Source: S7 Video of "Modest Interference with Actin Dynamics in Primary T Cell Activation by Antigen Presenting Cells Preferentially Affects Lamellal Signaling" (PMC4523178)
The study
The authors treat primed primary mouse CD4+ T cells (5C.C7 TCR transgenic) with a low dose of the actin-targeting drug Jasplakinolide, film them meeting antigen presenting cells (APCs), and test how the location and activity of signaling proteins depend on actin.

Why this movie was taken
It is one of a set following different tagged proteins under the drug. The T cell expresses PKCθ-GFP, a signaling protein, and is kept in 40 nM Jasplakinolide. The APCs are CH27 mouse B lymphoma cells loaded with 10 µM MCC agonist peptide. Live imaging at 37°C, 40x oil objective, one time point every 20 s, played at 2 frames per second. The legend describes DIC on top and, below, a top-down maximum projection of the GFP fluorescence (21 planes, 1 µm apart) in false color, blue low to red high. The sample frames supplied show only a grey DIC-like image, so it is unsure whether the fluorescence panel is visible here. No clock or scale bar is visible in them.

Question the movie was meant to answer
Under the drug, does PKCθ-GFP change its distribution in a T cell that meets an APC, and if so where, when and for how long?

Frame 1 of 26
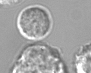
This system is a T cell meeting a cell that displays its antigen. The 5C.C7 T cell receptor recognises MCC peptide on MHC class II of the CH27 B lymphoma cell. In untreated T cells, engagement normally triggers calcium signaling and diacylglycerol production, while actin pushes the T cell membrane out over the APC to form a broad, flattened synapse. PKCθ is recruited from the cytoplasm to that membrane, held by diacylglycerol and by Lck-bridged association with CD28 [PMC3425079], gathers at the interface center [PMC4523204], and drives NF-κB activation. Jasplakinolide stabilises actin filaments and slows their turnover, so the experiment asks whether PKCθ still reaches the interface and stays there when actin is less dynamic.

The two central cells are closely apposed but show no established synapse. The smaller, smooth one is most likely the T cell: it is almost a perfect sphere with no leading edge or uropod, and it keeps its curvature where it faces its neighbour. The larger granular cell, most likely the CH27 APC, has an uneven margin with a lobe on its shoulder near the gap. The companion LAT-GFP couples, in which two small cells described as T cells dock on one larger granular cell, support these identities. The pair may be just touching, or still separate. Only the transmitted-light view is shown, so PKCθ's starting distribution cannot be read.

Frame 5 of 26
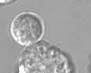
The two cells have now made contact and begun to form an adhesive interface, about 40 to 60 s into the movie. A narrow gap widens slightly in the first 20 s. The smaller cell, probably the T cell, then shifts toward its partner by about an eighth of its own diameter and closes the gap to a touch, which widens within the next 40 s into a short, slightly flattened boundary. The cell above barely moves in that step, so this is not drift of the whole view, but crawling, settling and flow cannot be told apart. Early attachment of this kind usually relies on LFA-1–ICAM-1 adhesion, with TCR–peptide–MHC binding once membranes meet; neither is visible here.

The larger cell does most of the deforming: its margin rises as a thin wedge against its partner's flank, with a fine membrane edge on the other side, while the smaller cell stays nearly spherical elsewhere. In untreated couples, the T cell typically spreads actively, driven by actin. Here the APC's own ruffling seems to shape the first contact, while Jasplakinolide might restrain the T cell's spreading. Contact starts the window for PKCθ recruitment, but this view cannot show whether it occurs.

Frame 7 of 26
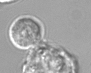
The two cells have moved from tentative touching to close coupling, mostly in the last 20 s. The smaller cell first regains an almost complete round edge, so the early flattened boundary was provisional. It then loses that edge across a broad facing patch, bounded by a notch on each side, while the larger cell's near end narrows into a shoulder that meets it. Loss of the edge fits closely apposed membranes, though overlap in depth could add to it.

So sudden a widening suggests active adhesion and spreading rather than passive settling. In other T cell–APC couples, TCR signaling activates LFA-1 and drives actin-based spreading; a similar step here would mean that 40 nM Jasplakinolide leaves enough actin remodeling for coupling. Both cells change shape at the contact, so the APC probably contributes to closing it alongside the smaller, presumed T cell. Normally PKCθ would accumulate at such an interface soon after coupling, but its signal is not visible here.

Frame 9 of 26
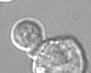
The cell couple is consolidating its contact: over 40 s, a narrow junction becomes a broad, oblique interface. The larger cell's tapered shoulder was temporary. Within 20 s its near end fills out into a blunt dome along its partner's flank, and by now the smaller cell's facing side has flattened against it, with the contact roughly half as wide again. A small lip now bridges the lower corner of the contact, though which cell makes it is unclear.

The smaller cell flattens only where it touches and stays round elsewhere, which fits a local adhesive response, probably LFA-1 binding plus actin-driven spreading. A motile larger cell pressing on it could produce part of the same shape. In untreated couples, T cells commonly spread a wide interface within the first minute or so of tight coupling; if this is a productive couple, stabilised actin has not prevented that step. Apart from the small lip, the smaller cell, probably the T cell, sends no membrane over the APC. PKCθ's response remains unseen.

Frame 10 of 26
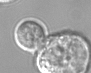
The couple now behaves as one mechanical unit: both cells shift the same way over 20 s, while the neighbouring cell at the edge of the view stays almost still, so this is not stage drift. The larger cell also swings alongside its partner, making their interface steeper. The contact survives this movement at about the same width, suggesting load-bearing adhesion, probably LFA-1–ICAM-1, rather than loose touching. Which cell drives the movement is unclear.

The lip at the lower corner has shrunk to a small pointed remnant beside a notch, so it is a transient protrusion being retracted or drawn into the contact. The dark seam between the cells has also broken up into a granular, poorly defined boundary. That fits closer or more interdigitated membranes, as seen by electron microscopy in untreated 5C.C7–CH27 couples in the first minutes [PMC4523204], but tilting of the interface could blur it too. The larger cell's granules rearrange as it moves, with no clear polarisation toward the contact. Stabilised actin has therefore not prevented short-term coupling; PKCθ remains unreadable.

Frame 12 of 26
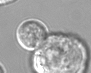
The couple has stopped widening its contact and is now holding it while the cells reposition around it. Over 40 s the larger cell's near flank moves under its partner, its shoulder filling in at the lower corner of the interface. The smaller cell first shifts toward its partner by less than a tenth of its diameter, then stays put. The upper corner becomes a slightly deeper cleft, so the contact is no broader overall and may be a little shorter. A motile larger cell, or cortical tension pulling the pair together, could each produce this.

The smaller cell, probably the T cell, stays round away from the interface and sends no visible membrane over its partner. It is adhering without further spreading, perhaps because stabilised actin limits the effort; untreated cells can also plateau here. The pointed remnant of the lip disappears in the first 20 s. The thinner rims are probably refocusing. Refractile granules sit near the lower corner, but they do not establish polarisation. PKCθ remains unseen.

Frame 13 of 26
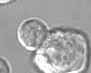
The couple has resumed widening its contact. Within 20 s the larger cell slides up along its partner's flank and fills much of the cleft at the upper corner, lengthening the interface by roughly a third to a half. The smaller cell moves only slightly, and its facing side is now flattened along a nearly straight, better-defined seam. The flattening is still confined to the contact, which favours adhesion spreading zipper-like from an existing patch, probably through LFA-1–ICAM-1, with cortical remodeling in one or both cells.

The larger cell may crawl or be pulled by the junction, but a nudge from outside remains possible, because the separate cell below moves the same way while the one above barely does. The smaller cell extends no obvious lamella, so its own actin-driven spreading is not shown. Under Jasplakinolide the contact can still grow at this stage. A larger interface offers more membrane for PKCθ, but its recruitment remains unseen.

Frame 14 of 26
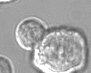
The couple keeps its contact while the larger cell remodels beside it, so the last widening has not continued. Over 20 s the larger cell's near side separates into two parts: a rounded, sharply edged shoulder facing the middle of the interface, and a steeper lower flank that ends in a thin, tapering process against its partner. A smooth, granule-poor strip lies between shoulder and partner. It could be cortex-rich cytoplasm, a thin lamella from either cell, or overlap of the two, and the crisper edge may partly reflect a focus change.

The straight seam is lost in its lower half, where a narrow cleft opens, suggesting local peeling or retraction while adhesion elsewhere holds. Both cells shift the same way while the neighbour below moves oppositely, so they remain coupled and a shared push is less likely here. The smaller cell keeps its round free side and extends no lamella. The larger cell is again the more active partner, leaving the T cell's own actin response unclear and PKCθ unseen.

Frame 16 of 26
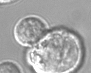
The couple has re-sealed its contact and kept it. Within 20 s the larger cell's separate shoulder and lower process merge into one flank that lies straight along its partner, and this oblique seam persists for the next 20 s. The lower cleft was therefore brief, or partly a focus effect, and not the start of detachment. The smaller cell is again flattened only at the contact.

In the second 20 s the larger cell pushes out a smooth, rounded lobe just beyond the lower corner of the interface, while its far side rounds up. The lobe could be a broad actin-driven protrusion or a pressure-driven bulge where the cortex is weaker; it does not wrap the partner. A few dark, vesicle-like bodies now sit just behind the larger cell's side of the seam, too few to show organelle polarisation. Adhesion tolerates this remodeling under Jasplakinolide, and the remodeling cell is probably the APC; the smaller cell, probably the T cell, stays passive in outline. PKCθ remains unseen.

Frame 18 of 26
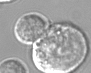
The larger cell takes back its lower lobe and rounds up while the contact holds. The lobe is blunted to an angle in the first 20 s and absorbed into a smooth flank in the next 20 s. Such a short life fits a pressure-driven bulge reabsorbed by the contractile cortex, though a retracting actin-driven protrusion remains possible. Either way, under Jasplakinolide the larger cell still changes shape within tens of seconds.

The junction keeps about the same length. Its seam first stays straight and thin, then its middle and upper part becomes granular and indistinct, leaving a crisp edge only at the lower corner. Membrane interdigitation or overlap could explain this, as could tilt or focus. A tiny pointed projection appears at the upper corner, of uncertain origin. Dark vesicle-like bodies persist by the lower corner, a local cluster rather than clear polarisation. The smaller cell stays round and sends out no broad lamella. PKCθ remains unseen.

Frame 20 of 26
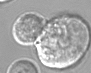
The larger cell now climbs along its partner's flank while staying tethered at the lower corner of the contact. Over 40 s its body shifts, mostly in the second 20 s, yet that corner barely moves and is drawn into a short, pointed beak. This suggests load-bearing adhesion resisting the movement, probably LFA-1–ICAM-1. A dark spot in the beak could be one of the vesicle-like bodies or a pocket trapped between membranes.

At the upper end, the larger cell first rounds into a sharp shoulder beside a dark cleft, then fills much of it. The smaller cell loses its curved edge there, so the interface again looks longer and straighter, although focus may contribute. The smaller cell still extends no broad lamella.

The larger cell's coarse granules now lie mainly in its contact-facing half, with smoother cytoplasm or nucleus behind. That may be early polarisation, or simply rotation. Under Jasplakinolide the couple still remodels without detaching; PKCθ remains unseen.

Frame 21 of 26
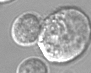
The larger cell has given up or absorbed its lower tether and moved further up along its partner, which loosens the contact without visibly ending it. Within 20 s its body shifts by roughly a tenth of its diameter, the beak and its dark spot disappear, and its lower flank pulls into a nearly straight, taut edge. The smaller cell barely moves and regains much of its curved margin on the facing side, so the longer, straighter interface of my last note did not last.

This fits local adhesive bonds slipping or peeling under load while cortical tension rounds the smaller cell; tilt or refocusing could exaggerate it. The neighbour below swings in close to the straightened flank, so flow or an outside push may have contributed, and active crawling is not proven.

The larger cell's granules still lie in its contact-facing half, a persistent asymmetry but not proof of signaling-driven polarisation. The smaller cell shows no clear lamella, and PKCθ remains unseen.

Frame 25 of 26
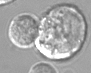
The couple stays attached, so the loosening in my last note was not the start of separation. Over 80 s the larger cell's straight, taut lower flank relaxes, becoming convex within 20 to 40 s, then swells into a blunt lobe tucked beneath its partner at the lower corner. Cortical tension easing there, or actin-driven spreading, could each produce this. In the last 20 s both cells shift the same way while the neighbour below moves oppositely, which favours load-bearing adhesion over shared flow.

Behind that corner, small dark spots give way to one larger, vacuole-like body, which then flattens. Vesicle fusion or fluid uptake is possible, as is a pocket between overlapping membranes. A similar but smaller dark body appears near the larger cell's margin well away from the contact within 20 s and persists, so such bodies are not special to the interface. The larger cell's granules remain mostly toward the contact, but the curved boundary behind them breaks up after about 40 s, so rotation or focus still competes with true polarisation.

The smaller cell stays round without a broad lamella. Under Jasplakinolide contact persists, but PKCθ remains unseen.

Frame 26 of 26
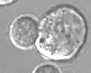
The couple ends the movie, about 500 s in, still attached, having kept a contact for over six minutes since tight coupling. In these 20 s the smaller cell moves slightly toward and along its partner, and its facing edge is again a clear curve, so the junction holds without flattening it much. That suggests stable adhesion with cortical tension keeping the smaller cell round, though refocusing may sharpen the edge.

The larger cell keeps its lower lobe, its far lower flank straightens, and a thin sliver of membrane appears outside its underside, probably a small fold or ruffle. The dark body near the lower corner is round again. It lies behind a continuous rim, favouring a vacuole over a trapped pocket, and its flattening was brief. Smaller dark bodies lie near the margin away from the contact too.

The granules are less clearly gathered toward the contact, weakening polarisation. Under Jasplakinolide, then, adhesion and shape change persist, with the smaller, presumed T cell round and its APC partner doing most of the remodeling. PKCθ's location and timing cannot be answered from this view.

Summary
A T cell recognises MCC peptide on an APC through its receptor. Normally, adhesion and actin remodeling build the interface to which PKCθ is recruited. Here, a small round cell, most likely the T cell, and a larger granular cell, most likely the CH27 APC, first touch at about 40–60 s and couple closely by 120 s. By 160 s the smaller cell has flattened locally against its partner. The contact lengthens around 240 s, opens a brief cleft at 260 s, and re-seals by 300 s. The larger cell does most of the remodeling: a lower lobe forms by 300 s and is absorbed by 340 s, and a short beak at the contact's lower corner appears by 380 s and is gone by 400 s. Between 340 and 440 s the larger cell also swings around its partner by about 30° without letting go. The contact flattens the smaller cell less from 400 s, but it is still present at 500 s with that cell nearly round again. Adhesion thus outlasts repeated changes in interface shape, probably through integrin bonds balanced against cortical tension. Under Jasplakinolide, the APC at least still remodels within tens of seconds.

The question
This movie, as supplied, does not answer the question. No PKCθ-GFP fluorescence is visible in any frame, so I cannot say whether PKCθ leaves the cytoplasm, where it goes, or how long it stays. The absence of signal here is not evidence against recruitment. In untreated couples PKCθ gathers at the interface center [PMC4523204, PMC5310840], and 40 nM Jasplakinolide is reported to impair the actin-rich lamellum [PMC5310840], but neither finding tells what PKCθ did in this cell. The transmitted-light view supplies only the context: cells apparently separate or barely touching in frame 1, closely coupled by frame 7, with a broad contact in frame 9 and a persistent one through frame 26. That gives more than six minutes during which recruitment could occur. The smaller cell is probably the T cell, because small smooth cells dock on larger ones in the companion movies and one legend names two such cells as T cells. Without a matched untreated PKCθ couple, no effect can be assigned to the drug.

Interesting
1. The smaller cell stays round and extends no broad lamella, apart from a brief lip of uncertain origin at 140–160 s, while its partner remodels repeatedly. If it is the T cell, stabilised actin may limit spreading without preventing adhesion. Yet a companion SLP-76-GFP T cell at the same dose keeps a uropod-like tail and spreads over its APC, so the drug alone may not explain the round shape. Confidence: high for the asymmetry, low for the cause. Test: compare spreading across Jasplakinolide doses and vehicle in many GFP-identified T cells, and include peptide-free APCs.

2. The contact's lower corner appears to act as a temporary anchor, drawn into a beak at 380 s and lost by 400 s, as the larger cell swings around its partner. This could mean that adhesive bonds are concentrated there and slip under load. Confidence: moderate for tethering, low for the molecules. Test: image labelled LFA-1 and ICAM-1, block LFA-1, and measure pulling force with micropipettes.

3. Dark bodies recur in the larger cell near that corner, with a round, vacuole-like one at 500 s. Smaller ones also appear near the margin away from the contact from 420 s, so they may be ordinary vacuoles rather than a response to the interface. Local fluid uptake, vesicle fusion and overlapping membranes remain possible. Confidence: low. Test: combine fluid-phase dextran, a membrane dye and 3D imaging, and compare with unattached APCs.

